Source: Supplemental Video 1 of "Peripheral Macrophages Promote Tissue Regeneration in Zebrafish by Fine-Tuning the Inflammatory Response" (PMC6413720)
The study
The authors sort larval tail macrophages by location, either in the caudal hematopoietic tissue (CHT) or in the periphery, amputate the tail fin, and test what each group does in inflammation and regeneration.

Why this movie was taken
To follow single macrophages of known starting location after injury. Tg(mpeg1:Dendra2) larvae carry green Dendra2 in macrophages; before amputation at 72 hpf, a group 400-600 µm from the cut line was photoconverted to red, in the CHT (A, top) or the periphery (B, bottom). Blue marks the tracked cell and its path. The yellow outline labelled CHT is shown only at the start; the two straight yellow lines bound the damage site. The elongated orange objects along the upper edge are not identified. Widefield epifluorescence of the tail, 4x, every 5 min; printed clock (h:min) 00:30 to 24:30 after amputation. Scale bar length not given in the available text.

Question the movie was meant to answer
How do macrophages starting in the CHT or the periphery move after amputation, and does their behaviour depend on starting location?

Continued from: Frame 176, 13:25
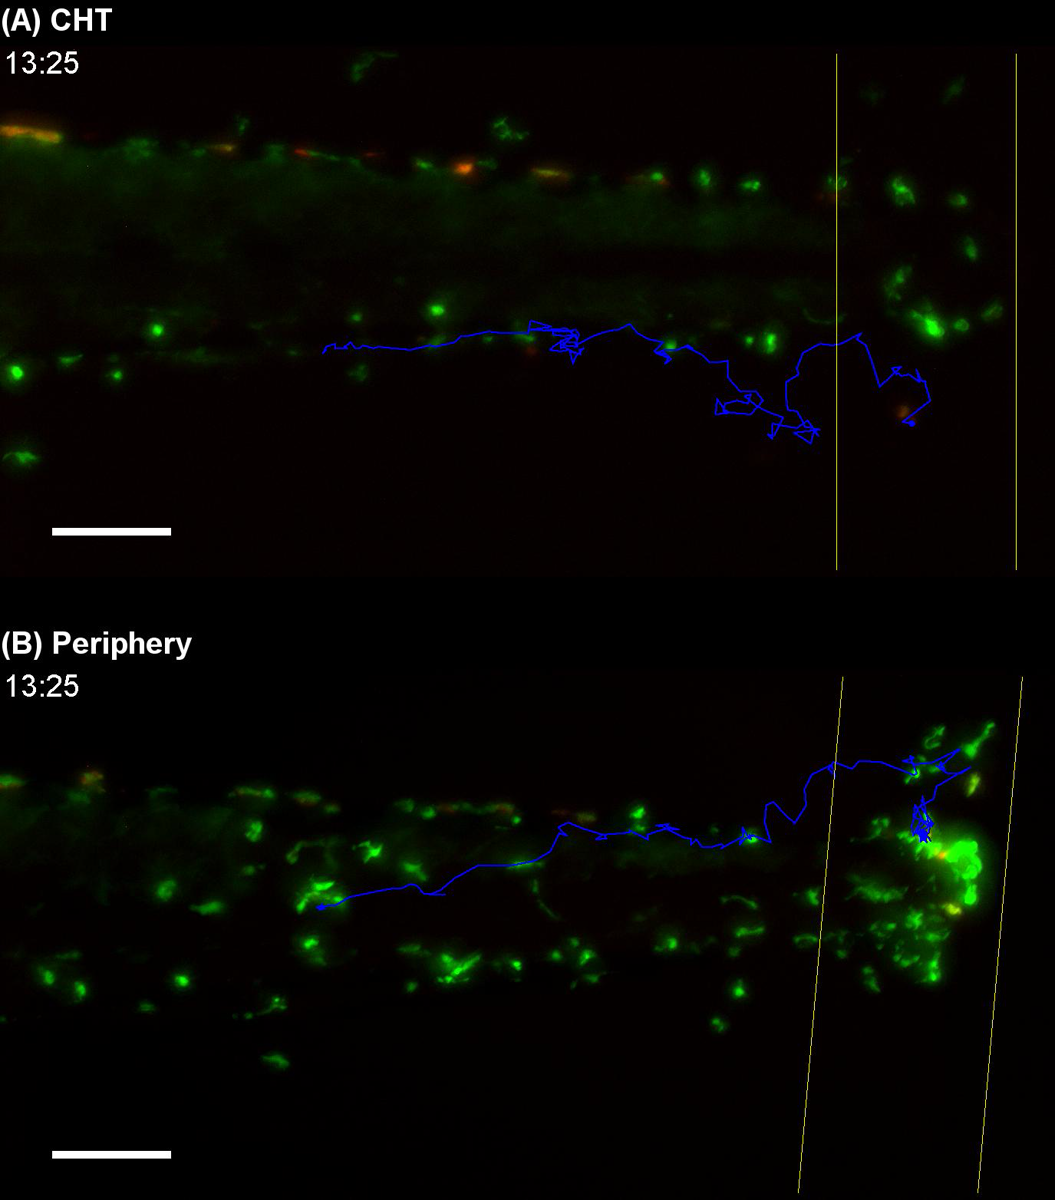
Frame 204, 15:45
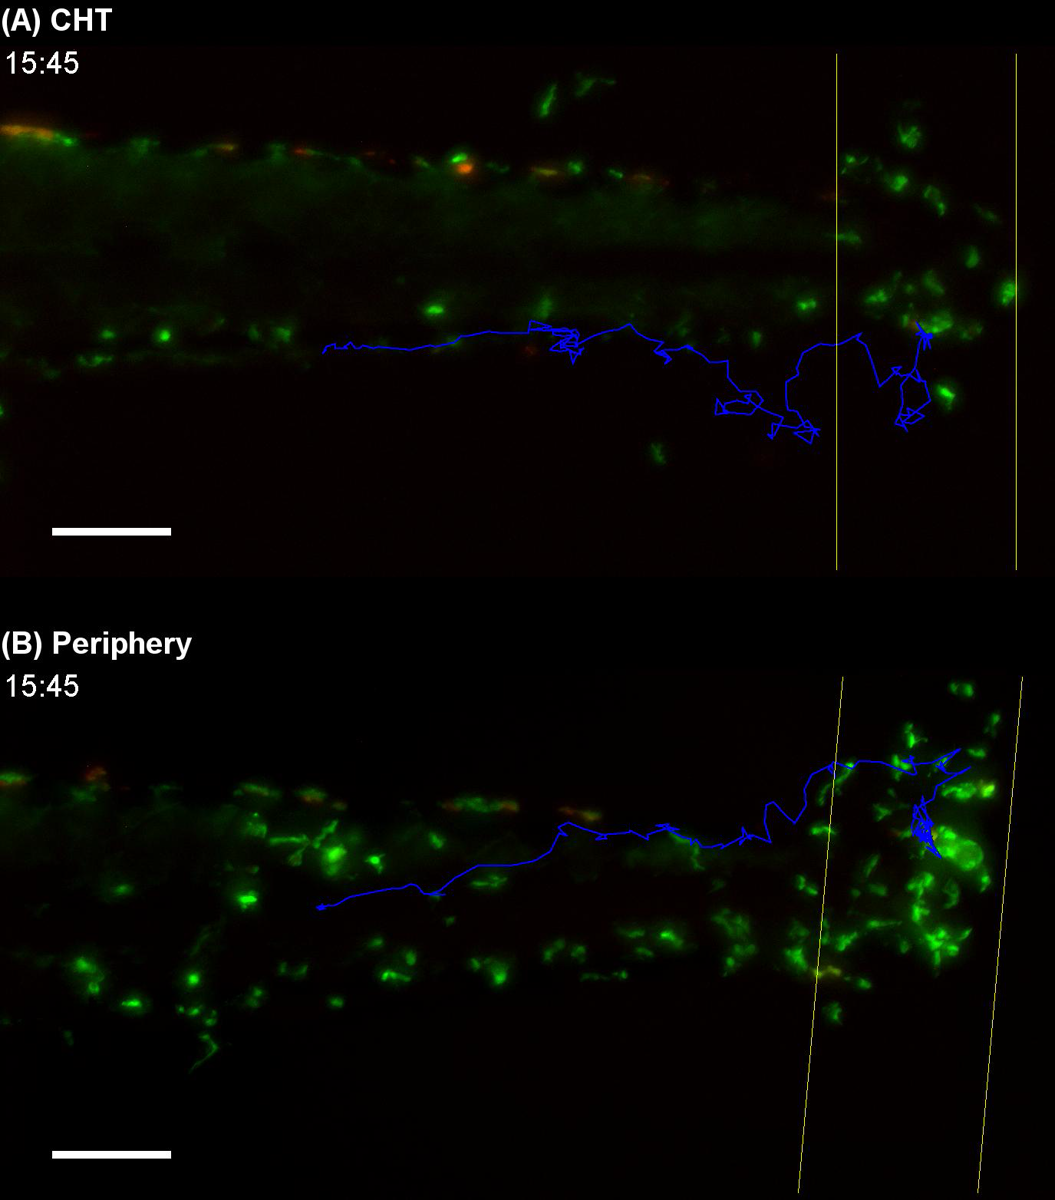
The CHT macrophage finally joins other cells at the wound, whereas some peripheral-larva macrophages now move away from the cut. The CHT cell winds in place until about 14:15, runs dorsally to the edge of the loose macrophage group by 14:35 and then makes only small movements there, still beside it at 15:45. Its earlier avoidance was therefore temporary. More unconverted cells now occupy that larva's damage zone, so recruitment there is late rather than failed.

In the periphery larva, the tracked cell slips ventrally by 13:50 but stays on the clump's flank. The clump resolves into a rounded, ring-like mass, perhaps macrophages around debris or one swollen with engulfed material; widefield cannot separate these. The mixed-Dendra2 macrophage on its ventral side draws away around 14:30. It appears to be the cell seen dorsally near the border at 15:00 and back ventrally on the border by 15:45, probably on its way out. The other mixed macrophage instead stays dorsally beside the cut. Unconverted cells still enter dorsally and gather ventrally, so retention now looks selective, with inward and outward movement overlapping.

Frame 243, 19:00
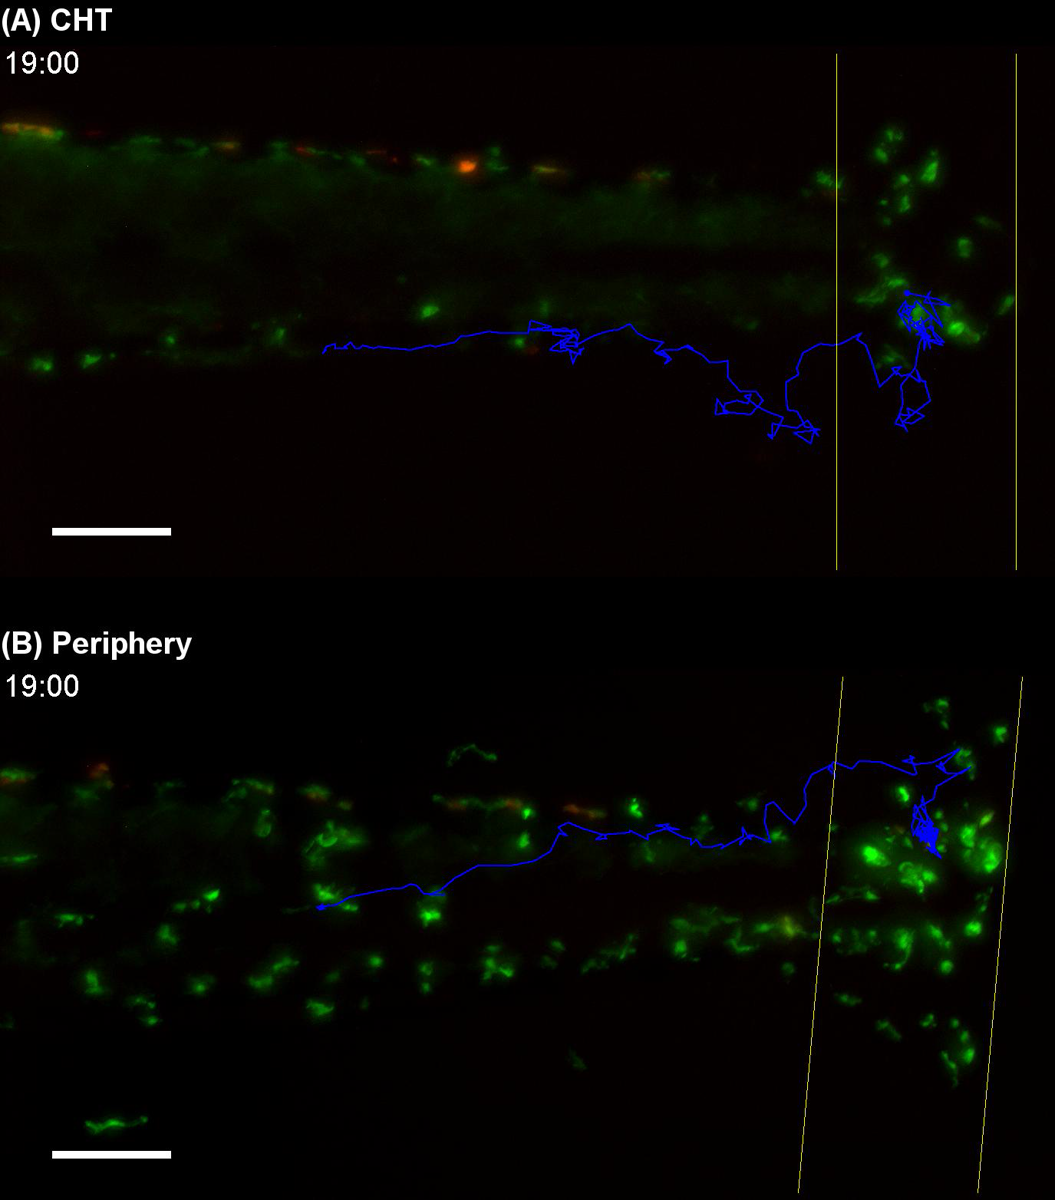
Both tracked macrophages are now held at the wound, so their behaviour converges despite very different arrival times. The CHT cell keeps turning within a small area among other macrophages, and its path thickens into a dense knot by 19:00. The peripheral cell also adds only short back-and-forth steps. Both look motile rather than immobilised, which suggests local searching or debris handling. The converted signal of each is faint or hidden after about 17:30-18:00, so the late paths rest on the authors' tracking.

In the periphery larva, the mixed-Dendra2 macrophage leaves the damage zone ventrally by 16:00, supporting the earlier hint of exit. It then lingers with the ventral group just short of the border and edges back toward it by 19:00, so it has not truly dispersed. The other mixed macrophage hardly leaves its place by the cut, so wound cells differ in how firmly they are held. The ventral group brightens around 17:20 and then loosens, again marking a recurrent gathering site.

The ring-like mass breaks into separate bright clusters by 19:00, while other macrophages spread ventrally along the cut from about 17:55. Retention therefore involves continual regrouping, perhaps as debris clears and attractant sources shift, though neither is visible.

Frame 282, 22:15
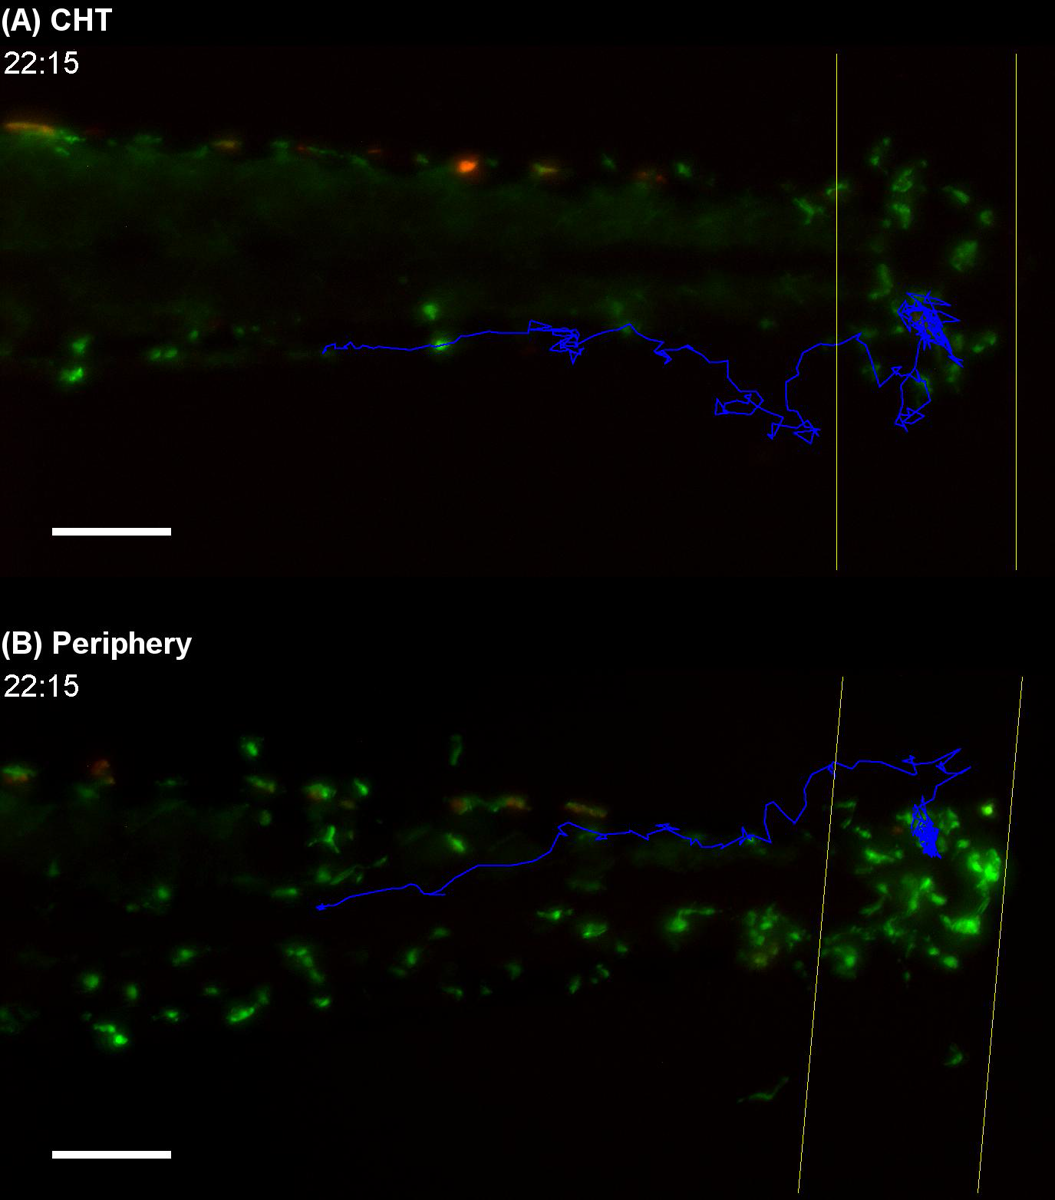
Tracked macrophages stay at the wound, and retention looks increasingly like local patrolling. In the CHT larva the marked path makes a ventral excursion around 21:20-21:35, but converted signal remains in the knot at that time, so the path may briefly follow another cell while the converted macrophage stays. Its neighbours spread out and elongate along the wound. The peripheral path barely leaves its own knot, now almost 13 hours after the cell reached the clump's flank.

In the periphery larva, the bright clusters open from about 19:45 into a mesh of separate, elongated or branched macrophages, loosest between about 20:15 and 21:00. Debris may be dwindling or adhesion loosening. The dispersal is short-lived: from about 21:15 cells line up along the cut, and a bright cluster re-forms there by 21:45. Few cells remain in the ventral fin fold near the cut, so the sources holding them may have narrowed.

One mixed-Dendra2 macrophage stays near the cut dorsally. Another re-enters at the border by 19:30. Mixed signal lies deeper inside at 20:40-21:10, back at the border at 21:40 and in the ventral group by 22:15. If this is one cell, it shuttles between wound and gathering site, though several mixed cells make its identity uncertain. That group compacts and loosens repeatedly.

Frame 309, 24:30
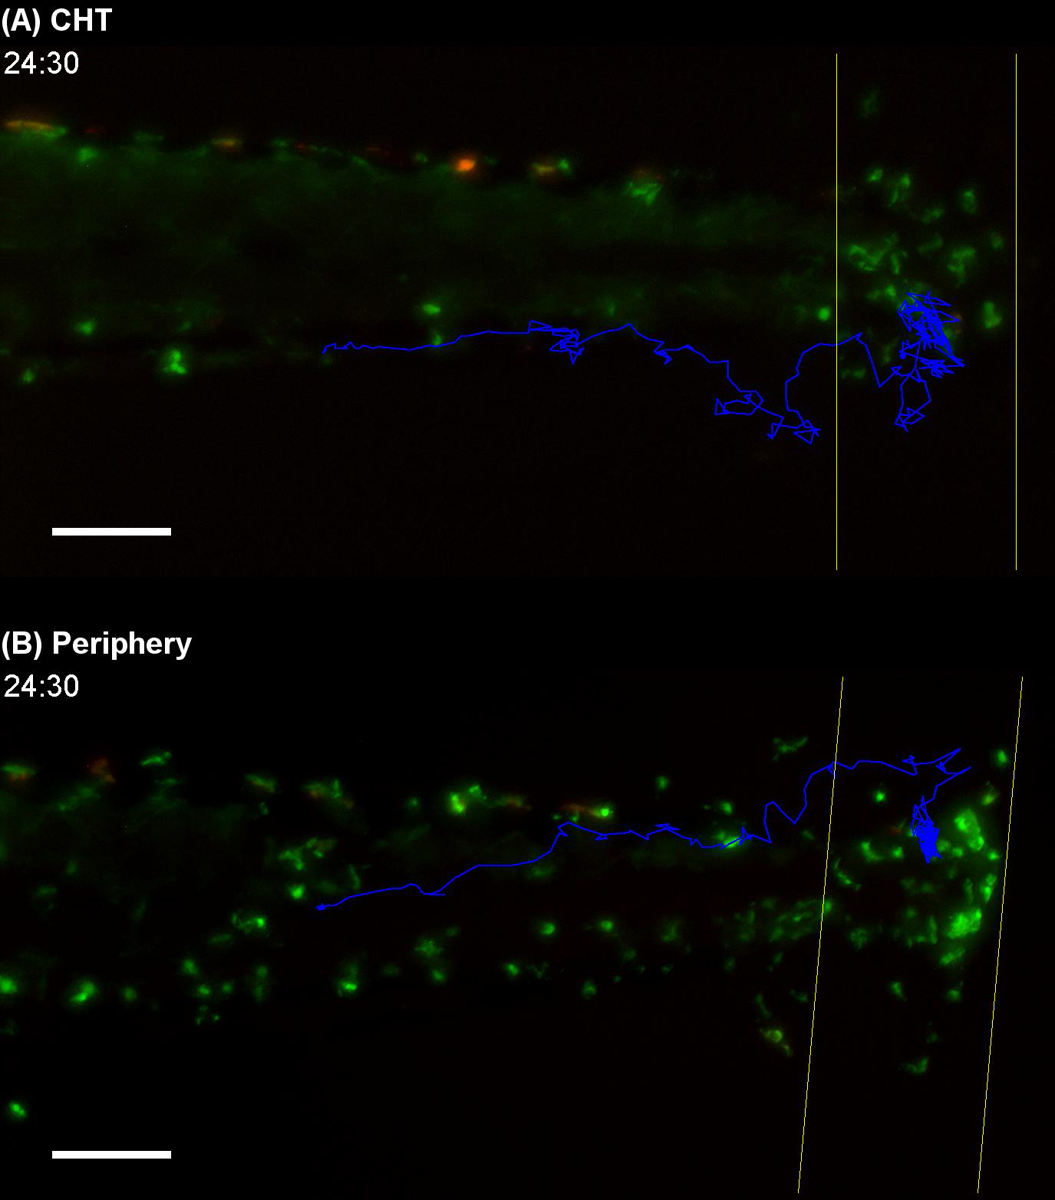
At a day after amputation, the wound still holds its macrophages. In the CHT larva the marked path spreads ventrally from about 22:30, but by 23:20 the strong converted signal lies at the edge of the earlier knot, apart from the path, and stays there. The late path may therefore follow a different macrophage, while the converted cell probably never left. The peripheral path scarcely leaves its own knot. Starting location thus matches a difference in route and arrival time here, not in final fate, but one tracked cell per site cannot make that a rule.

In the periphery larva, macrophages condense into a curved band along the cut between about 22:45 and 23:30, which separates into looser clusters by 24:15. Attraction probably persists at the healing edge, where macrophages could support regrowth, though no regeneration is visible. The gathering group strings out toward the wound by 23:20. Cells also reappear in the ventral fin fold, so my suggestion that sources had narrowed to the middle was premature.

A mixed-Dendra2 macrophage leaves that group by 22:40, roams ventrally, enters the damage zone by 23:45 and is outside again by 24:30, strengthening the shuttling idea; another still sits dorsally by the cut. Unconverted cells also collect dorsally near the border, their direction unclear. The damage zone holds two-fifths to half of each larva's visible macrophage signal, little changed since about 16 hours, so accumulation has levelled off without clear resolution.

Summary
Amputating the tail fin sets off a recruitment system in which macrophages migrate to the wound and are then held there. In other work on larval fins, calcium signalling is needed to recruit macrophages and reactive oxygen species to activate them (PMC8032883); no such signal is visible here. Macrophages nearest the cut supply most early arrivals, by 01:35, which fits other work in which local cells arrive before those from distant sites such as the CHT (PMC7604347). More distant cells move in bursts, stalls and reversals, so attraction biases their paths without dictating each step. The tracked peripheral macrophage reaches the border by 06:50 and is inside by 07:15. By about 09:15 it reaches the flank of a bright macrophage clump and stays near it. The tracked CHT macrophage stalls in the niche until 06:10, crosses the ventral fin fold, enters by 12:00 and settles beside other wound macrophages from about 14:40. In the periphery larva, the clump becomes ring-like by 15:45, breaks up, is loosest between about 20:15 and 21:00 and briefly re-forms as a band along the cut near 23:15. The share of macrophage signal in the wound levels off from about 16 hours in both larvae, with no clear resolution by 24:30.

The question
Partly answered. Both tracked macrophages migrate to the wound and appear to remain there, so macrophages starting at either site can be recruited. Their routes and timing differ: the peripheral cell travels dorsally and is inside by 07:15, when the CHT cell is still well short; the CHT cell enters only by 12:00. Both paths end in dense knots, but late on they are less certain: converted signal is faint or hidden after about 17:30-18:00, and in the CHT larva it lies apart from the path around 21:30 and after 23:20, still within or beside the knot. Each condition is one larva with one tracked cell. Converted neighbours from the same site also diverge: one peripheral cell enters only around 10:35, and one CHT cell barely moves until it is lost from view after 05:15. Dependence on starting location is therefore suggested, not established, and macrophage function is not tested.

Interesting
1. Ventral macrophages in the periphery larva repeatedly gather just short of the damage zone (05:05, 07:15, 10:35, 17:20). A vessel end, tissue boundary or debris could create a staging point. The recurrence is clear, the cause unknown. Image vessels, epithelium and dying cells together in several larvae.

2. Macrophages with mixed Dendra2 appear in both larvae: near the periphery group from 00:30, and in the CHT larva's ventral fin fold from about 03:00. In the periphery larva one stays beside the cut from 13:10 to the end, while another leaves by 16:00 and seems to shuttle across the border. They could be partly converted cells, converted cells making new protein, or cells that engulfed converted material. Mixed signal is fairly certain; single-cell identity is not. Confocal tracking could show whether converted protein is cytoplasmic or in phagosomes, and whether one cell shuttles.

3. The periphery larva's wound macrophages compact, form a ring-like mass, then disperse and re-form a band, while the CHT larva's stay looser. This may reflect the debris load, or macrophages relaying signals to each other. The reorganisation is clear; the difference may be between individuals. Label apoptotic cells and vary macrophage number or wound size across replicates.

